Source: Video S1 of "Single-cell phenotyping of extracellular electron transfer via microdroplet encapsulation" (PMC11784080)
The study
The authors enclose single bacteria in water droplets in fluorinated oil, incubate them, and inject copper, an alkyne and a probe (CalFluor488) that becomes fluorescent when copper is reduced. Droplets are then sorted by fluorescence to look for bacteria that pass electrons out of the cell.

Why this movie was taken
It shows the emulsion immediately before sorting. The sample is a mixture of Shewanella oneidensis MR-1 (wild type) and a ∆Mtr-pathway knockout deficient in extracellular electron transfer; the paper describes a 1:1 mix. Cells were diluted so that about one droplet in ten should receive a cell; droplets were incubated at 30°C for about 24 h before and again after injection. Single panel, greyscale, apparently bright field; no fluorescence is shown and the two strains are not marked. The polygonal compartments are packed droplets. The printed "822 x" is probably magnification. There is no scale bar; frame interval and duration are not given.

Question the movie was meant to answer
What is the state of the droplets and their contents just before sorting?

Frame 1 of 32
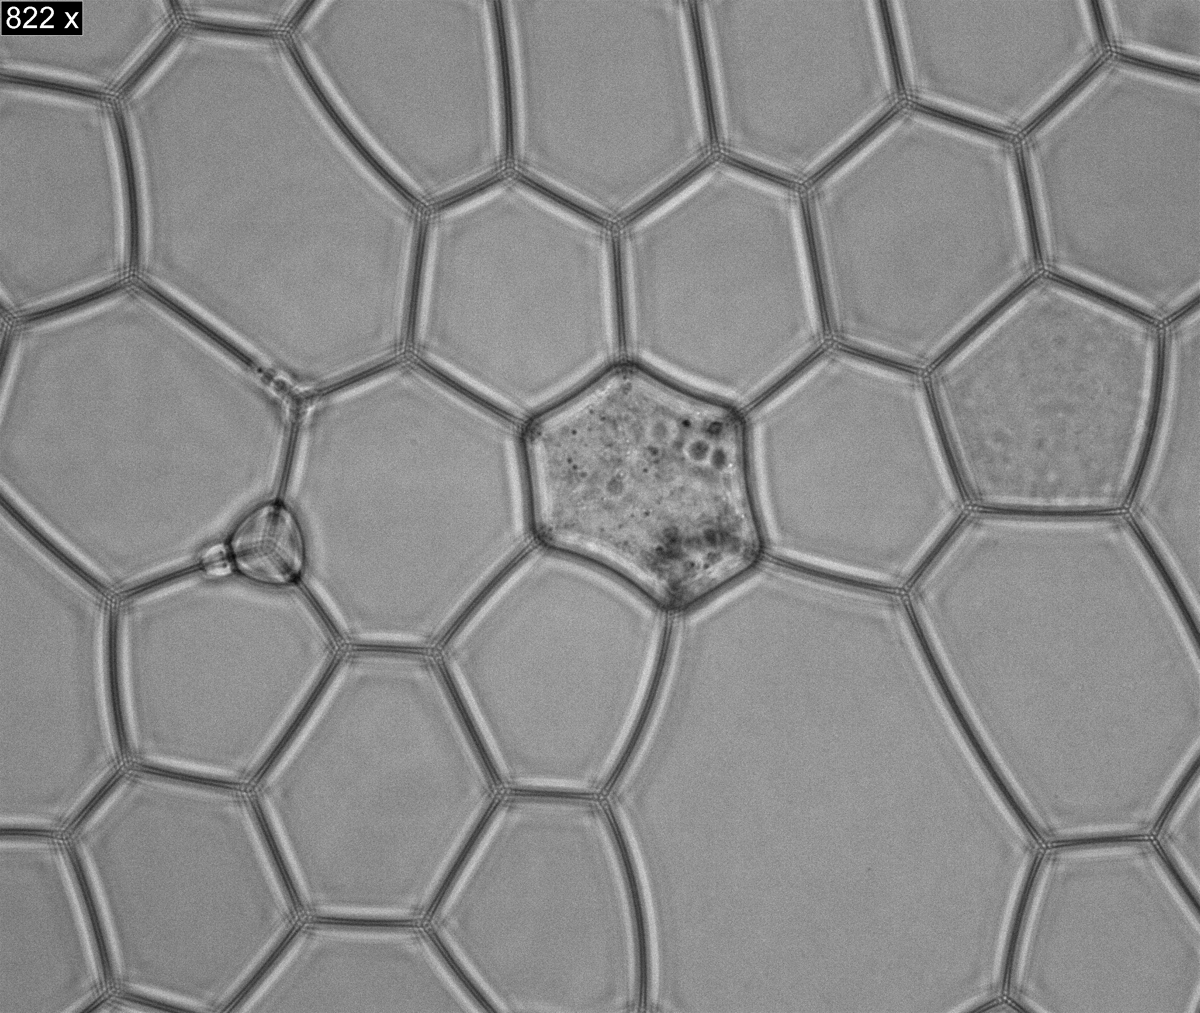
Each droplet is a sealed culture in which any founding bacterium and its descendants keep their own medium and products, so a single cell's capacity for extracellular electron transfer can become a droplet-wide signal. In wild-type *Shewanella oneidensis*, the Mtr pathway's cytochromes carry respiratory electrons from the inner membrane across the outer membrane to acceptors outside. Here those electrons can reduce Cu(II) to Cu(I), which catalyses the joining of alkyne and CalFluor488 and switches on the probe. The knockout should grow but reduce copper poorly, and sorting will test that difference.

The emulsion now holds mostly compartments without a visible population, as expected from sparse loading. The central droplet is packed with granular material, dark clumps and rounded bodies, probably a dense, partly aggregated population descended from one or a few cells, although precipitate or cell debris could contribute. A second droplet, to its right, is finely mottled, perhaps a sparser or more dispersed population. The largest droplet, below the central one, is almost clear but carries a few faint, short specks that could be isolated cells or particles. Surfactant-stabilised oil films still separate the droplets, but their sizes vary, and some enlarged ones may reflect merging or injection. Tiny droplets lodge at a few junctions. Growth alone cannot identify strain, and this bright-field view cannot show copper reduction. Motility cannot be judged from one frame.

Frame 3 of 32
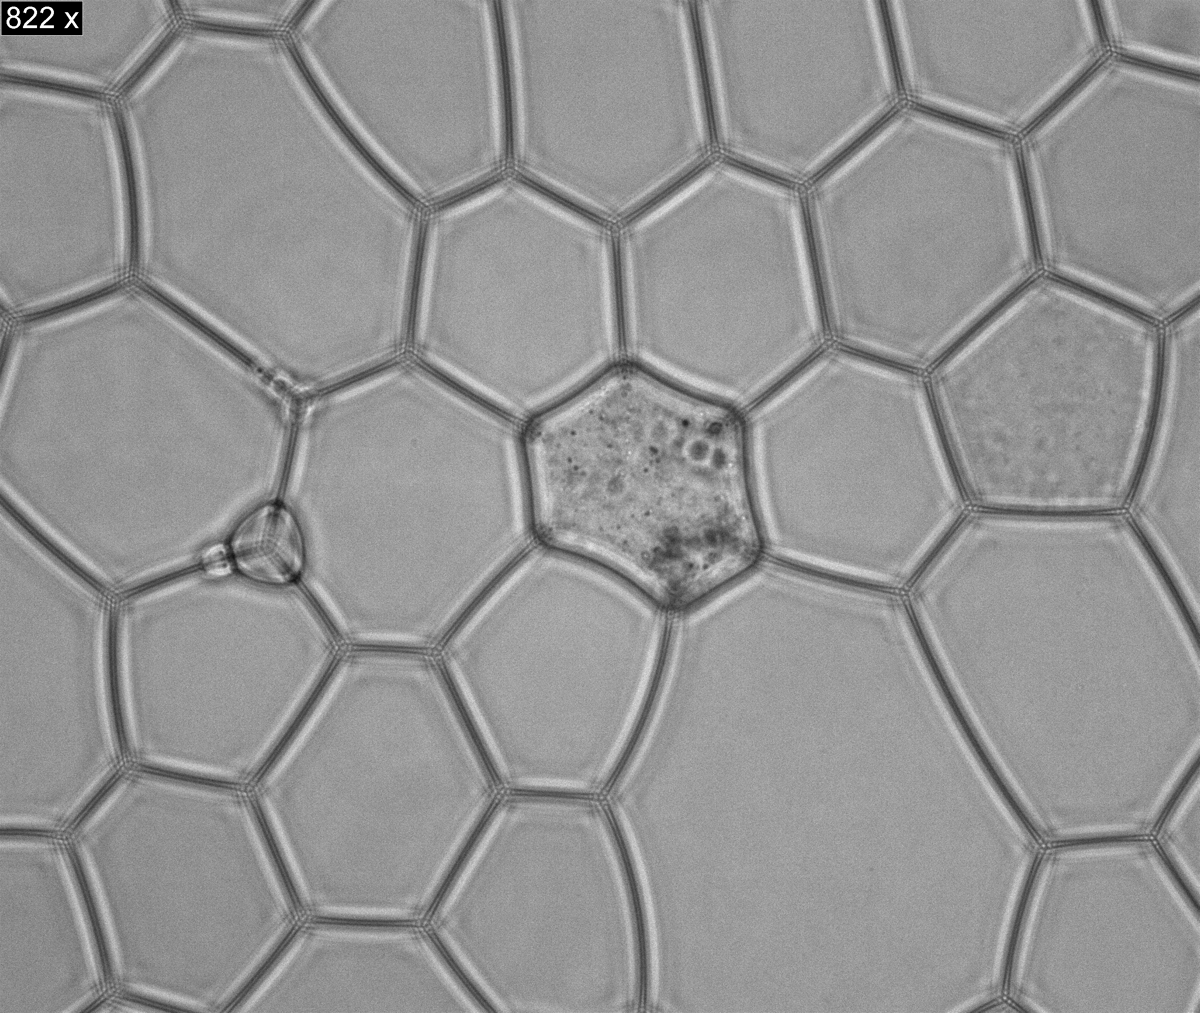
The material in the colonised droplets is partly mobile. In the central droplet, small granules shift by a small fraction of their own width, while the larger rounded bodies and the dark aggregate stay in place. In the second droplet only the finest specks shift, and its coarser mottling holds. Because the oil films are stationary, this is movement of the contents rather than drift of the emulsion. Suspended cells or particles are probably jostling around settled or adhering clumps. Brownian motion could suffice, and the unknown frame interval prevents a test of motility.

No material visibly crosses into the neighbours, so the cultures remain physically separate. Nearly all the central droplet's walls bow inward, most strongly the one shared with the five-sided neighbour below it, suggesting a lower internal pressure. In other emulsions, growing cells consume solutes and their droplets lose water osmotically to empty ones; that may have happened here during incubation, but no shrinkage is visible now.

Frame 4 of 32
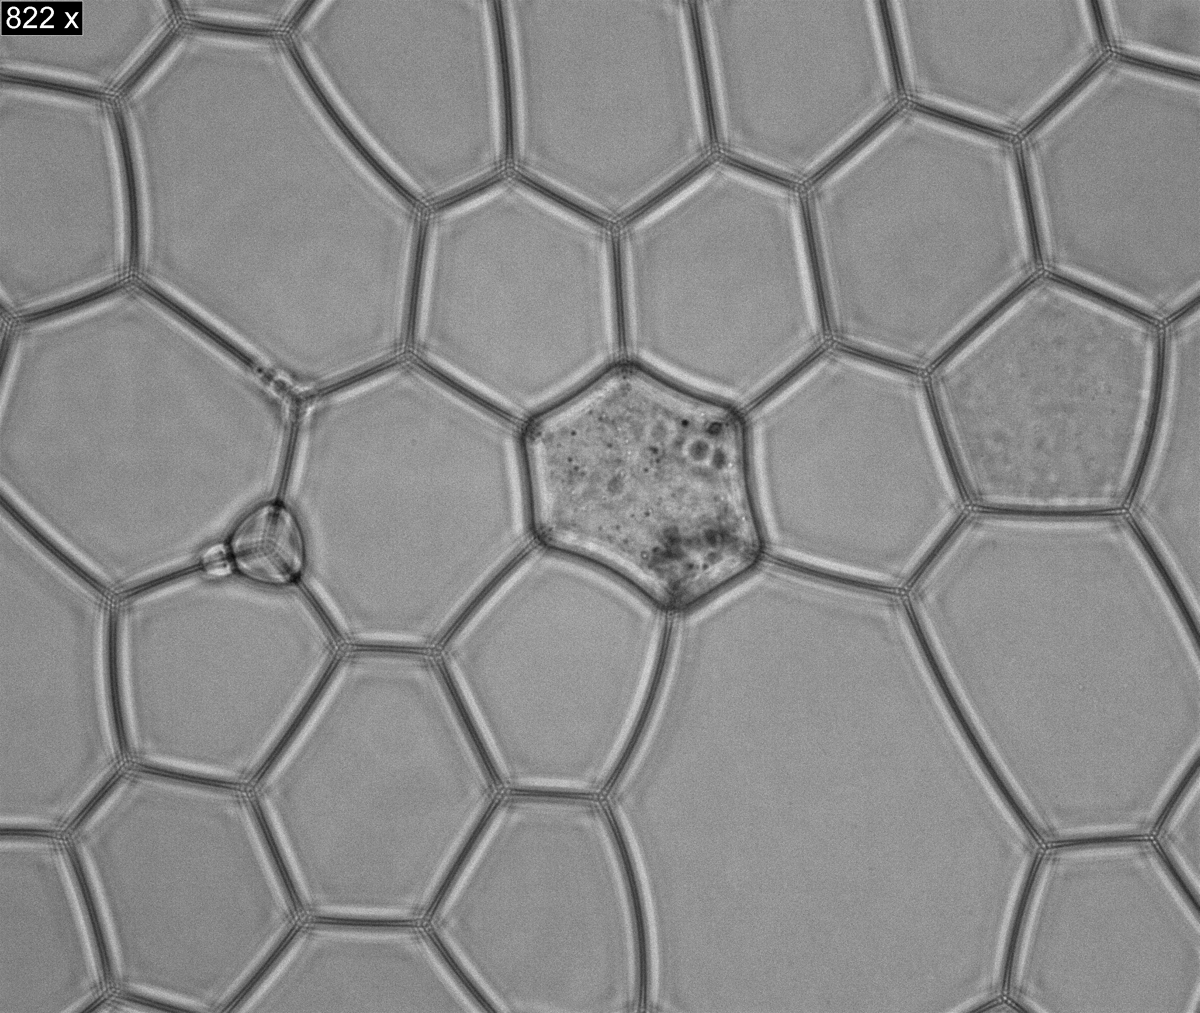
The cultures keep the same organisation over this single step, with no visible growth, dispersal, leakage or change in droplet shape. In the central droplet, the dark aggregate and the rounded bodies hold their positions, while the distinct granules and the fine texture between them each shift by a small fraction of a granule's width in unrelated directions. Its contents therefore seem to include a held fraction, probably clumped, settled or stuck at the oil interface, and a suspended one that includes many of the granules.

The second droplet keeps nearly the same pattern from frame to frame, its specks creeping rather than re-forming, so cells or particles there move little within one frame interval. No individual can be followed on a directed path, so swimming remains unproven. Copper is toxic to many bacteria and could have slowed or clumped cells after injection, but the frames cannot test that or show whether the cells are alive.

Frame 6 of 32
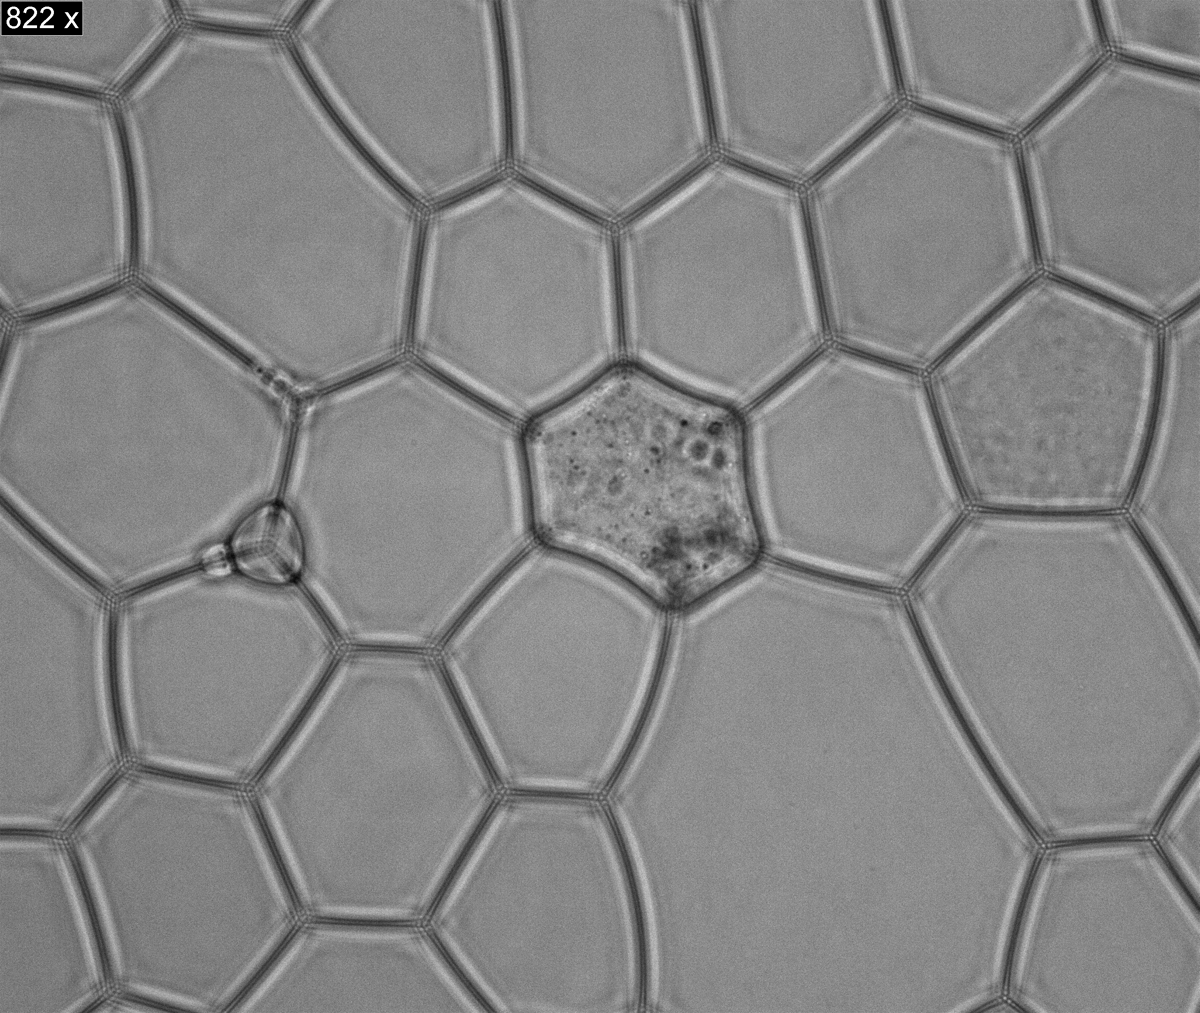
The cultures keep the same appearance over this interval. In the central droplet, the aggregate and rounded bodies keep their places while granules wander slightly between them, and the second droplet's fine specks creep within a coarser pattern that holds. This persistence strengthens the case for a held fraction beside a suspended one, but cannot by itself separate swimming from Brownian motion.

Two of roughly thirty whole or partial droplets hold an obvious population. The largest droplet and its neighbour to the right add a few faint, short bodies each, possibly isolated cells. Two to four occupied droplets is compatible with the intended one in ten, given so small a sample. At that loading, random (Poisson) seeding would give about 95% of occupied droplets a single founder, so each population is probably clonal, unless droplets merged. That matters for sorting, because a mixed droplet could let wild-type cells reduce copper on behalf of knockout neighbours.

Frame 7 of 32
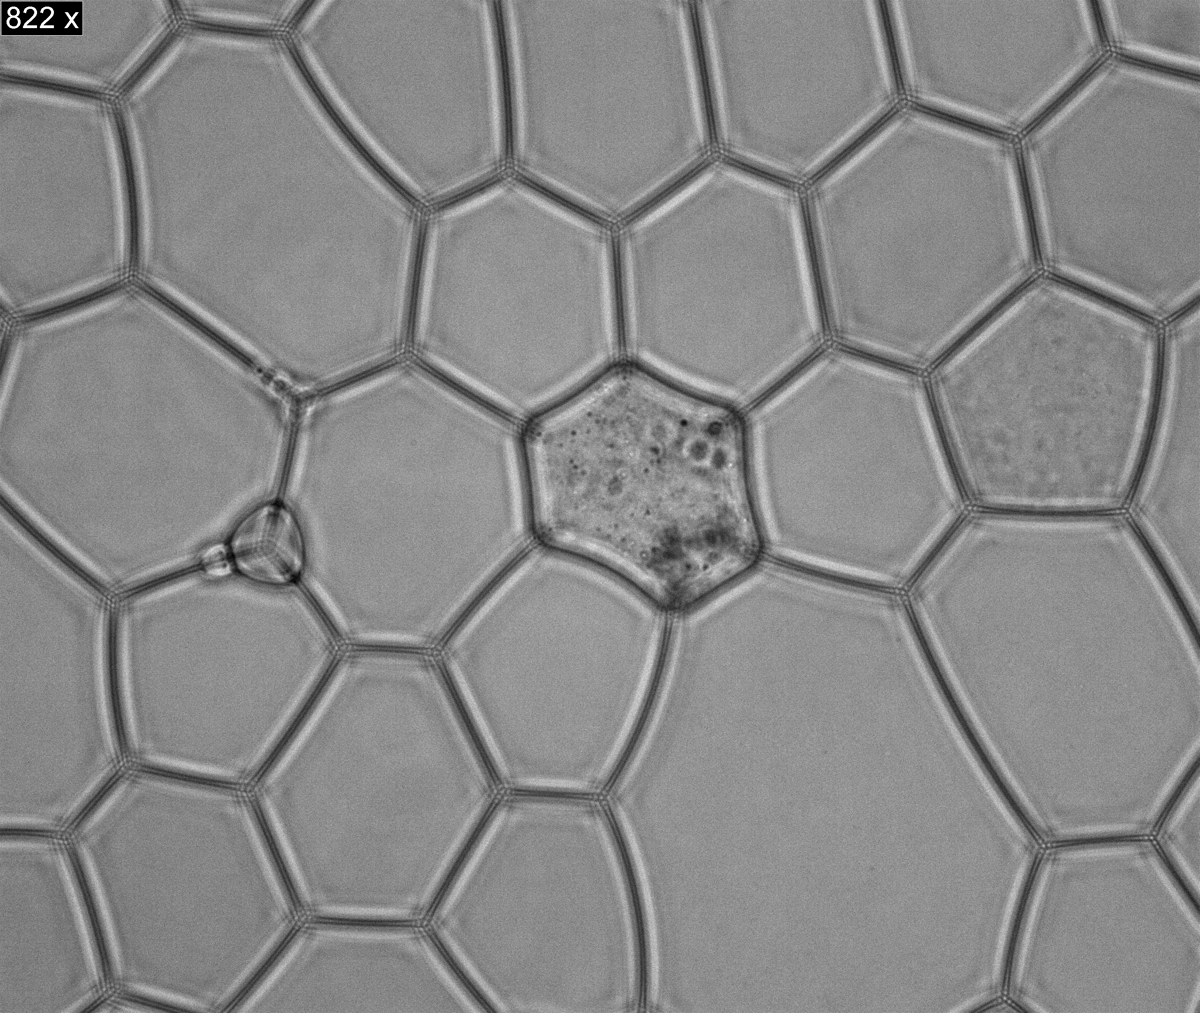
The two cultures stay in the same state over this single step, with no visible growth, clumping or exchange of material between droplets. In the central droplet, the dark aggregate and rounded bodies keep their arrangement, and granules shift by less than a tenth of their width. The second droplet's coarse mottling is unchanged and only its faintest specks differ. These movements are as small as before, so they add no evidence for swimming.

The intact oil films, and the absence of any granular material in adjoining droplets, show that the particulate contents remain confined, as sorting requires. They cannot show whether small molecules are also retained. In other fluorinated-oil emulsions, some dyes move between droplets, with surfactant micelles or vesicles as possible carriers (PMC6778136), which would blur the link between a droplet's fluorescence and its own cells. Whether the CalFluor488 product does so here cannot be judged without fluorescence.

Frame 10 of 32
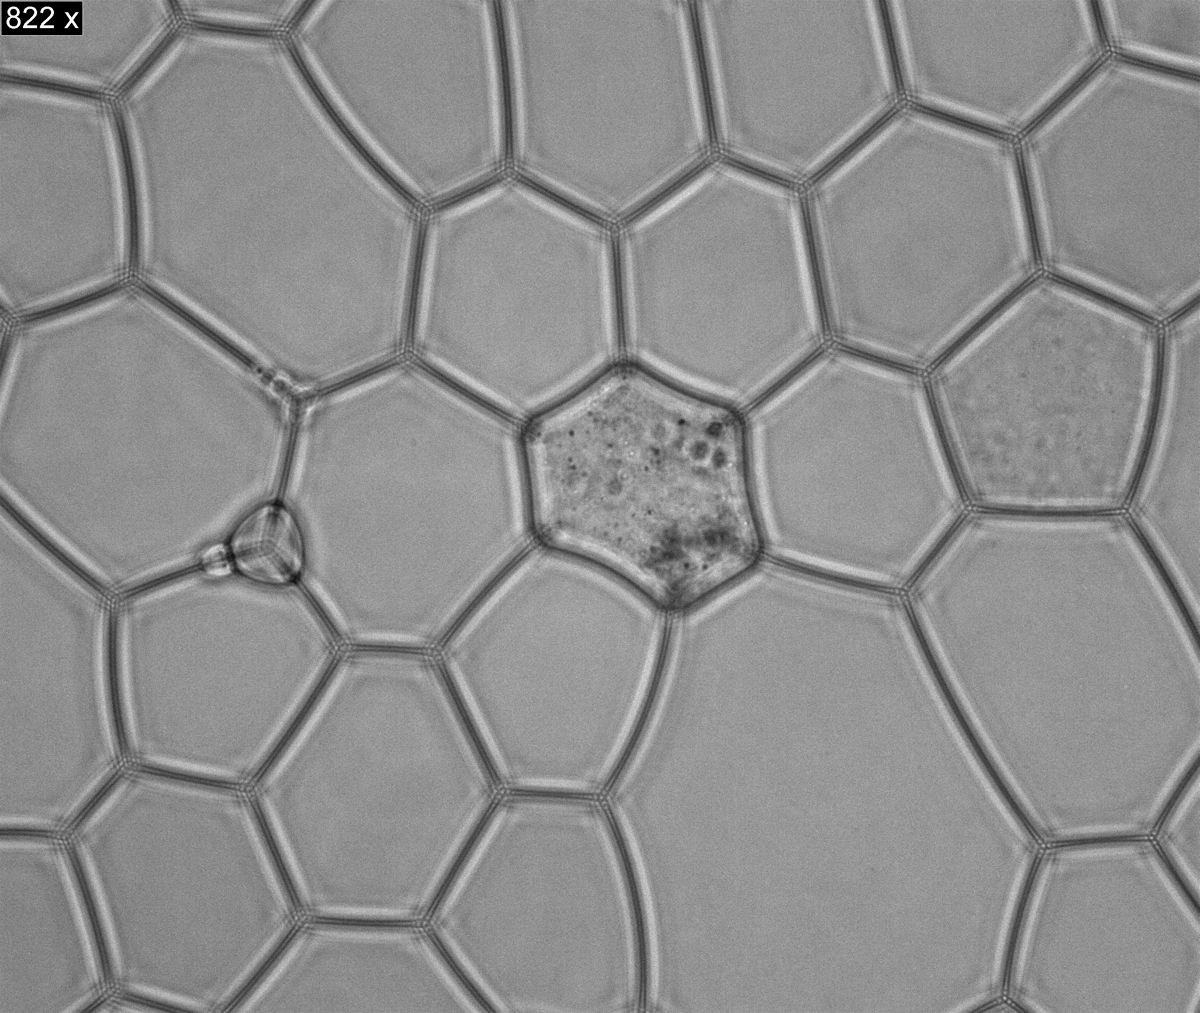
The cultures again hold their organisation, with no visible growth, dispersal or merging, but these three steps make the slow movement clearer. In the central droplet, granules wander by roughly a quarter of their width in differing directions, and a dark granule that overlay one edge of an isolated rounded body is no longer seen there. In the second droplet, specks beside the lower film creep the same way along it, which could be slow flow at the interface or cells moving along it. The aggregate and rounded bodies stay in place.

The lasting contrast between the two droplets matters for the assay. If the material is mostly cells, the central population is denser and more clumped, perhaps because its founder started dividing earlier, its cells adhere more, or copper affected it differently. A strain difference is possible but cannot be inferred from appearance. Because probe activation should depend on both cell number and each cell's copper-reducing activity, a crowded droplet of weak reducers could narrow its signal gap with a sparse droplet of strong ones. Sorting would therefore read the whole droplet's output, not electron transfer per cell.

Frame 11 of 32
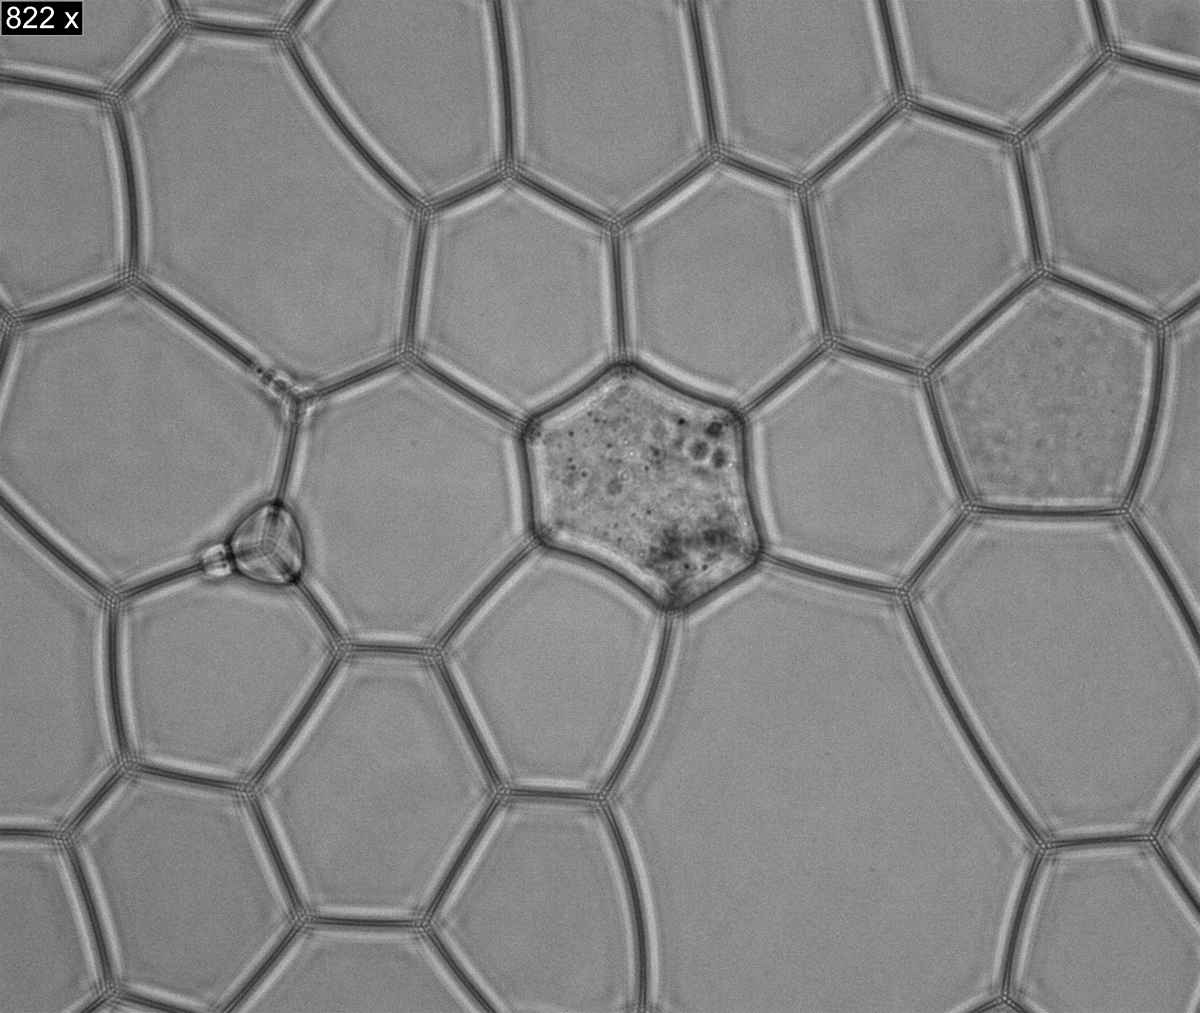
The two cultures do not visibly change state over this single-frame step: nothing grows, disperses or crosses an oil film. The second droplet's faint specks keep nearly the same pattern as in the previous frame, with only slight shifts, and the central droplet's granules, rounded bodies and aggregate stay in register. One frame interval is evidently short compared with the time the suspended material takes to move its own width, so single steps say little about which parts are held and which are free. Neither pattern shows swimming.

Most other droplets look clear, but that rules out only dense populations. The few faint specks in the largest droplet and its right-hand neighbour show what a founder that divided little or not at all, or a few scattered cells, could look like, so obvious colonisation gives a minimum estimate of occupancy. Such droplets would probably yield little probe signal even if their cells were wild type, so low fluorescence at sorting could reflect poor growth as well as a missing Mtr pathway.

